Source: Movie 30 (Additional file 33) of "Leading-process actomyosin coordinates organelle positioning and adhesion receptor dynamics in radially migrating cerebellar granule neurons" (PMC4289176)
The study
The authors film cultured cerebellar granule neurons from 7-day-old mice migrating along glial fibres, and use drugs to test what myosin II and actin filaments do in organelle movement and cell adhesion.

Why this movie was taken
It is one of a set in which neurons are filmed before and after a cytoskeletal drug is added to the bath. Here the drug is 5 µM jasplakinolide, which hyperstabilises actin filaments. The neuron expresses JAM-C-pHluorin, an adhesion receptor carrying a tag that fluoresces only at neutral pH, so it reports receptor at the cell surface. Single panel, shown in grey; spinning disk confocal. The printed clock (h:min:s) runs from 00:00:42 to 01:00:44 over 21 frames, about 3 min apart. The legend says drug was added after 18 to 50 min of migration; the exact moment in this movie is not given, and the first and last frames carry no drug label. The direction of migration is not labelled in these frames. Scale bar 10 µm.

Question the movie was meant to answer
How do the cell and its surface JAM-C signal behave before and after jasplakinolide is added?

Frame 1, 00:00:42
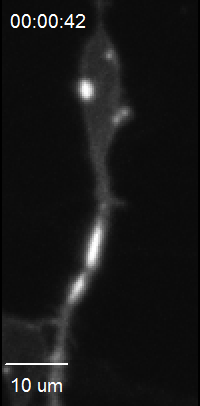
A cerebellar granule neuron, caught early in the recording, is holding most of its brightest surface JAM-C in a few discrete patches rather than spreading it evenly over its membrane. The cell has a spindle-shaped body, a thick tapering process on one side and a much thinner one on the other; the thick one is probably the leading process, though a single frame cannot show which way the cell travels. JAM-C-pHluorin fluoresces at neutral pH, so receptor in acidic vesicles is largely silent. Two elongated patches, roughly 5 and 8 µm long, lie in line along the thick process, with one compact, bright spot and weaker ones at the soma edge. These are probably adhesive contacts with a glial fibre or another cell, neither of which is labelled, while the dim outline is receptor elsewhere on the membrane.

In migrating granule neurons, earlier work describes actin filaments and myosin II in the leading process pulling the centrosome and soma forward, while adhesions form and are released. Filament turnover should matter for both. Jasplakinolide blocks disassembly, so it tests whether movement and adhesion remodelling need dynamic actin. Short side protrusions suggest active actin at the surface now, but motion and drug status cannot be judged yet.

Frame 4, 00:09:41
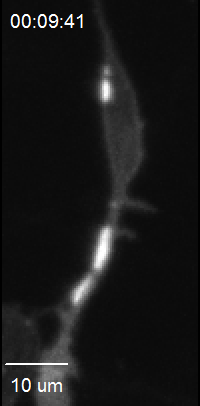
The neuron is migrating: its soma has moved roughly 4 to 5.5 µm toward the thick process, which supports the earlier guess that this is the leading process, and a longer, thinner trailing process is drawn out behind it. The two elongated JAM-C patches have stayed nearly in place, so the soma has closed at least a third of its gap to them. The compact JAM-C spot also held its position while the soma passed it, and now lies toward the rear. That is what adhesions anchored to an unlabelled partner would do, with the soma probably pulled forward by actomyosin.

Adhesion turnover is selective: the weak double spot on the soma's flank was gone within 3 min, by release, internalisation or loss from focus, whereas the large patches persist. Beyond the distal patch a broad lobe has swollen around the leading process, probably this cell's own ruffling membrane, though a neighbour's growth cone cannot be excluded. Side protrusions extend at the soma–process junction, and a thinner one came and went, consistent with dynamic actin. The clock precedes the legend's 18-min minimum, so this is probably pre-drug behaviour.

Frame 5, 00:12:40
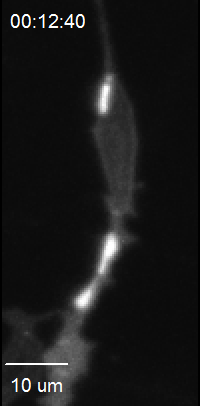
The neuron is still migrating: its soma rear has advanced about 2 µm in 3 min, and its front has broadened into the base of the leading process, nearly reaching the nearer patch. The patches and the rear spot also shift forward by about 0.5 to 1 µm. Faint background fibres show no common forward shift, so this is not clearly drift, and the contacts may already be creeping forward.

The adhesions are being remodelled in place. JAM-C in the nearer patch has become concentrated at its soma-facing end, leaving a narrower tail, and the far patch has brightened and compacted at its distal end. The rear spot and its weaker companion now form one streak about 5 µm long at the base of the trailing process. Receptor may be clustering, or these contacts may be stretched or reoriented by traction; a focus change could contribute.

Just ahead of the far patch, the lobe around the leading process is now about 7 µm wide, with a ragged edge, and reaches closer to the soma, as spreading, actin-driven membrane would. The longest side protrusion at the soma front has gone, leaving short stubs, so actin is probably still turning over before drug.

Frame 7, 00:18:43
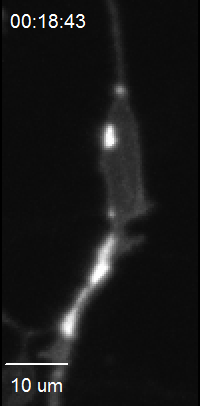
The neuron's adhesions are now moving with its soma. The rear JAM-C streak splits: by 15:42 a small spot is left at the base of the trailing process, while the bright remainder compacts and travels about 6 µm forward along the soma's flank over the 6 min. The rear of the soma body advances about 5 µm in the same time, so this cluster is no longer overtaken but carried along. The distal patch and the brightest part of the nearer one also shift about 4 to 5 µm forward, while the static background moves about 1 µm or less. The earlier picture of contacts staying fixed while the soma slides past therefore no longer holds.

Clusters coupled to forward-moving cortical actin could produce this, but so could a moving partner or the cell rolling around it. The broad lobe ahead of the distal patch collapses, by 15:42 into finger-like protrusions and by 18:43 into a small wedge, as the patch moves into its place. A weak spot appears at the soma front, and side protrusions beside the soma–process junction lengthen, suggesting actin is still dynamic. The clock has just reached the legend's earliest drug time, with no sign of arrest.

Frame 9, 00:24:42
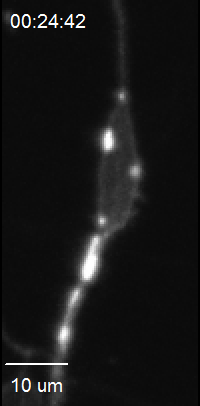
The neuron's advance has slowed as its front meets the nearer patch: its rear edge moves only about 1 µm in 6 min, against about 5 µm over the previous interval, and the compact JAM-C cluster on its flank has nearly stopped. The faint static background shifts by 1 µm or less, so little real advance may be left; a neighbouring process moves further, about 3 µm, which is probably its own movement.

Adhesion remodelling continues. The faint bridge between the leading-process patches resolves into a separate short streak, while the distal patch shrinks and the small spot at the soma front brightens. By 24:42 a new JAM-C spot has appeared on the opposite flank, close to where a small protrusion stood at 21:42. The receptor there may be clustering at a new contact, or the spot may have been exposed or come into focus.

The broad protrusions at the soma–process junction thin and then withdraw, leaving short spikes on the flank, and the process straightens. Such reshaping suggests that actin is still turning over. The slowdown could be an ordinary pause between steps or an early drug effect. The first is more likely, because the diffuse surface signal stays level, whereas in the sister drug movies the field brightens abruptly at what is probably drug addition.

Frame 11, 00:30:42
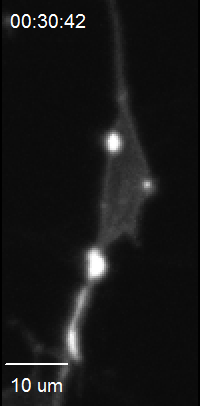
The neuron's soma has almost stopped advancing, but its shape and surface JAM-C contacts are still being remodelled. The compact flank cluster moves less than 0.5 µm along the migration axis in 6 min, extending the earlier slowdown. The JAM-C spot on the opposite flank persists and shifts about 3 µm outward and forward, which makes a passing focus artefact less likely. It now sits at the corner of a broader, triangular soma whose edge runs straight back to the trailing process, as if the membrane were tented between attachments under tension.

In the leading process, the nearer patch loses its soma-facing tail and rounds up, mostly after 27:43, while the distal patch lengthens. The small soma-front spot first moves rearward, then almost disappears, and the rear spot fades. Receptor may be coalescing, dispersing or being internalised. Short flank spikes give way to a pointed protrusion at the soma front, so actin still appears able to reorganise. The diffuse surface signal is still close to its starting level, without the sudden brightening seen in the sister drug movies, so this near-arrest is probably an ordinary pause before drug, although early jasplakinolide action cannot be excluded.

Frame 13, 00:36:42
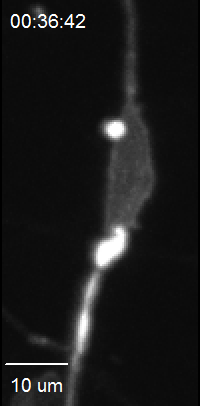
The neuron is no longer advancing, and between 30:42 and 33:44 its surface changes abruptly. Diffuse JAM-C signal over the soma and trailing process rises by about a third within one 3-min step, the pointed front protrusion disappears, the opposite-flank spot is lost, and the triangular corner there becomes a smooth bulge. The neighbouring cell and faint background fibres brighten too, so the rise comes partly or wholly from the bath, optics or focus rather than from new receptor in this cell. Similar jumps occur in the sister drug movies, in two of them at a break in frame timing, so jasplakinolide was probably added here.

Loss of protrusions fits that reading: in other neurons' growth cones, jasplakinolide stops actin assembly at the leading edge, which then retracts (PMC3281045). The lost spot may be a contact that released its tension. Meanwhile, the nearer patch lengthens from about 5 to 7 µm, extending a bright lobe that meets the soma, and the flank cluster begins to enlarge, so receptor is probably still accumulating or rearranging there; the general brightening exaggerates both.

After 33:44 the contacts and soma shift together by about 2 µm rearward. The background moves 1 to 2 µm the same way, so most of this is drift, and only tiny spikes regrow.

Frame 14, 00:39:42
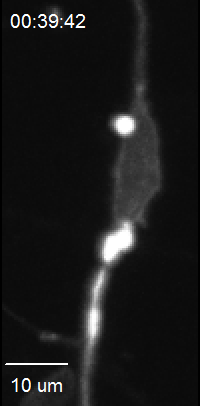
The neuron remains stalled, and its main JAM-C contacts now keep a nearly fixed arrangement. The flank cluster, distal leading-process patch and trailing process all shift about 1.5 µm sideways and 0.5 µm rearward, but so do the neighbouring process and the background. This is therefore mostly field drift, and it makes true recoil a less likely explanation for the previous rearward shift. Spacing between the three clusters along the migration axis changes by less than about 0.5 µm.

Local remodelling is slight: the nearer patch changes outline, its soma-facing lobe broadening, while the streak ahead of it stands out more sharply from the distal patch. The flank cluster grows a little even though the diffuse signal over the soma falls by about a tenth. Receptor may be rearranging within and into existing contacts, though focus could contribute. The soma keeps its smooth bulge, with a short spike and faint ridges at its front, perhaps folded membrane or cortex.

Drug is probably present after the abrupt brightening at 33:44. Contacts that persist without advance or large new protrusions fit actin stabilised by jasplakinolide, although the advance had already stopped before that step, so the drug may be holding a pause rather than starting one.

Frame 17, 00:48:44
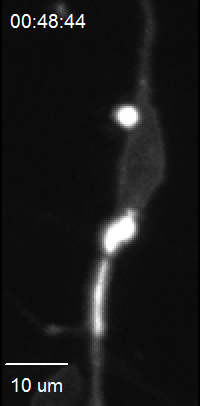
The neuron stays stalled, but JAM-C is still rearranging along its leading process and building up on its flank. The distal patch and the streak behind it have become one fairly even band about 12 µm long. The dimmer join between them fills in by 42:44, and the compact bright patch then evens out along the band. Receptor is probably spreading sideways within the membrane or along an extended contact, though new surface delivery or a focus change could contribute. The gap to the nearer patch persists, so the two contacts remain distinct.

The flank cluster has grown by almost a fifth in area and become rounder, while diffuse signal over the soma falls by about a fifth. The neighbouring cell's process dims by about the same fraction, so much of the diffuse loss is probably bleaching or focus; growth against it suggests that the cluster is gaining receptor.

The clusters shift about 1.5 µm rearward, but the neighbouring process moves about 1 µm the same way, leaving little room for real recoil. The front spike disappears by 45:43 with no replacement, and the soma's faint ridges fade, leaving a smooth surface. Continued arrest without protrusions fits jasplakinolide, probably present since about 33 min, but surface JAM-C is clearly not frozen.

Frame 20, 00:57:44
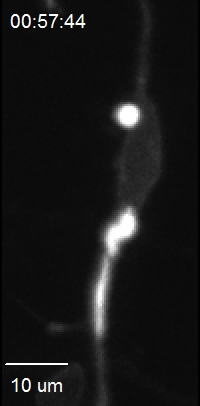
The neuron remains arrested, and its main JAM-C contacts hold their places. Over 9 min the flank cluster moves less than 0.5 µm, and its spacing to the leading-process contacts barely changes. The neighbouring cell's small shift accounts for little more than drift, so there is neither renewed advance nor clear recoil.

Only local rearrangement continues. The nearer patch narrows at its middle and draws out a dimmer tail, so its gap to the distal band shrinks but does not close, while JAM-C in the band is again somewhat concentrated midway along it. Receptor may be redistributing within stable contacts, though a slight tilt or focus change could contribute. The diffuse signal falls by about a seventh over the soma and a fifth over the trailing process. The neighbouring process dims similarly, which points to bleaching or focus more than to loss of receptor from this cell. The flank cluster still enlarges slightly against that trend.

The soma extends no sizeable protrusions, only tiny bumps on one flank. The clock is now past the legend's latest addition time, so drug should be present. Persistent adhesions without advance fit hyperstabilised actin. However, the stall began around 24 min, before the abrupt change at 33:44 that probably marks drug addition, so the drug more likely sustains the arrest than started it.

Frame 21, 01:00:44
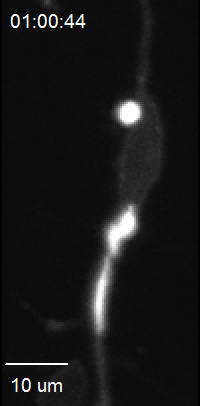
The neuron ends the recording still arrested, with its main JAM-C contacts persisting in a fixed arrangement. The flank cluster and leading-process contacts shift about 0.5 µm rearward together, as does the neighbouring cell, so this is drift rather than recoil. Receptor rearrangement is now minor: the nearer patch's soma-facing end becomes slightly more pointed, and signal in the distal band looks a little more even, though focus could explain both. The last tiny bump on the soma's flank flattens, leaving a smooth edge with no protrusions.

Over the hour, the soma advanced, contacts formed, split and disappeared, and protrusions came and went; advance stopped, then protrusions were lost while the largest JAM-C accumulations remained and the flank cluster about doubled in area. If the abrupt brightening at 33:44 marks drug addition, as the sister movies suggest, the slowdown came first and the loss of protrusions came with it. Hyperstabilised actin probably then maintains this state by limiting the turnover needed for traction and adhesion release. Without a marked addition time or a vehicle control, the movie cannot prove this.

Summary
A migrating granule neuron probably pulls its soma into the leading process with actomyosin while gripping its substrate through adhesions that must form, shift and release. Here surface JAM-C concentrated in a few patches on the soma and leading process. From 00:00:42 to 18:43 the soma advanced roughly 10 to 11 µm and drew out a thin trailing process. The large contacts first stayed nearly fixed while the soma slid past them. Between 12:40 and 18:43 the rear streak split, and its bright part moved forward with the soma and the leading-process patches. A broad lobe swelled around the distal leading process by 09:41 and collapsed into finger-like protrusions by 15:42, and short side protrusions came and went.

Advance slowed by 24:42 and had almost ceased by 30:42, when a new JAM-C spot sat at the corner of a triangular soma that still made protrusions. Between 30:42 and 33:44 the whole field brightened abruptly, diffuse soma signal by about a third. In the same step the spot and the front protrusion were lost and the soma rounded. Similar jumps accompany probable drug addition in the sister movies, so jasplakinolide was probably added here. From then to 01:00:44 the neuron stayed arrested and became smooth-edged. The contacts persisted at nearly fixed spacing, receptor still rearranged locally, and the flank cluster about doubled in area. Hyperstabilised actin could sustain this state.

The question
The movie answers this partly. Before the probable addition step, the neuron migrates and its JAM-C contacts split, move and disappear (00:00:42 to 18:43), then it pauses while protrusions and contacts still remodel (24:42 to 30:42). After it, the soma stays arrested and lacks sizeable protrusions, while bright JAM-C accumulations persist (33:44 to 01:00:44). This matches what blocked actin disassembly should do to protrusion, movement and adhesion release. However, the slowdown precedes that step, so the drug probably did not start it. The addition time is inferred, the brightening is field-wide and so not evidence of new surface receptor, and there is no vehicle control. The movie shows lasting arrest with stable adhesions but cannot prove that jasplakinolide causes it.

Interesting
1. The flank JAM-C cluster keeps a steady size until 30:42, then enlarges and rounds to about twice its area by 01:00:44, while diffuse soma signal falls by nearly half from its 33:44 peak. A neighbouring process dims similarly, so the diffuse loss is probably mostly bleaching or focus, but the cluster grows against it. Receptor may be trapped at contacts that gain it faster than they lose it. Confidence is moderate, because the cluster is saturated. FRAP of the cluster with a pH-insensitive tag alongside, with and without drug, would separate exchange from delivery.

2. The flank cluster and leading-process patches move forward together with the soma between 12:40 and 18:43, by about 4 to 6 µm, while the background moves about 1 µm or less. They may be coupled to cortical actin flow, or carried by a moving partner cell. Confidence in the movement is high, in its cause low. Imaging F-actin and a labelled glial fibre together would test this.

3. The soma slows once its front has reached the nearer patch (18:43 to 24:42), before the probable drug step. A strong adhesion there may act as a barrier that must loosen before the next step. Confidence is low, since this is one event. Comparing soma pauses with patch position in many untreated cells, or severing the patch by laser, would test it.

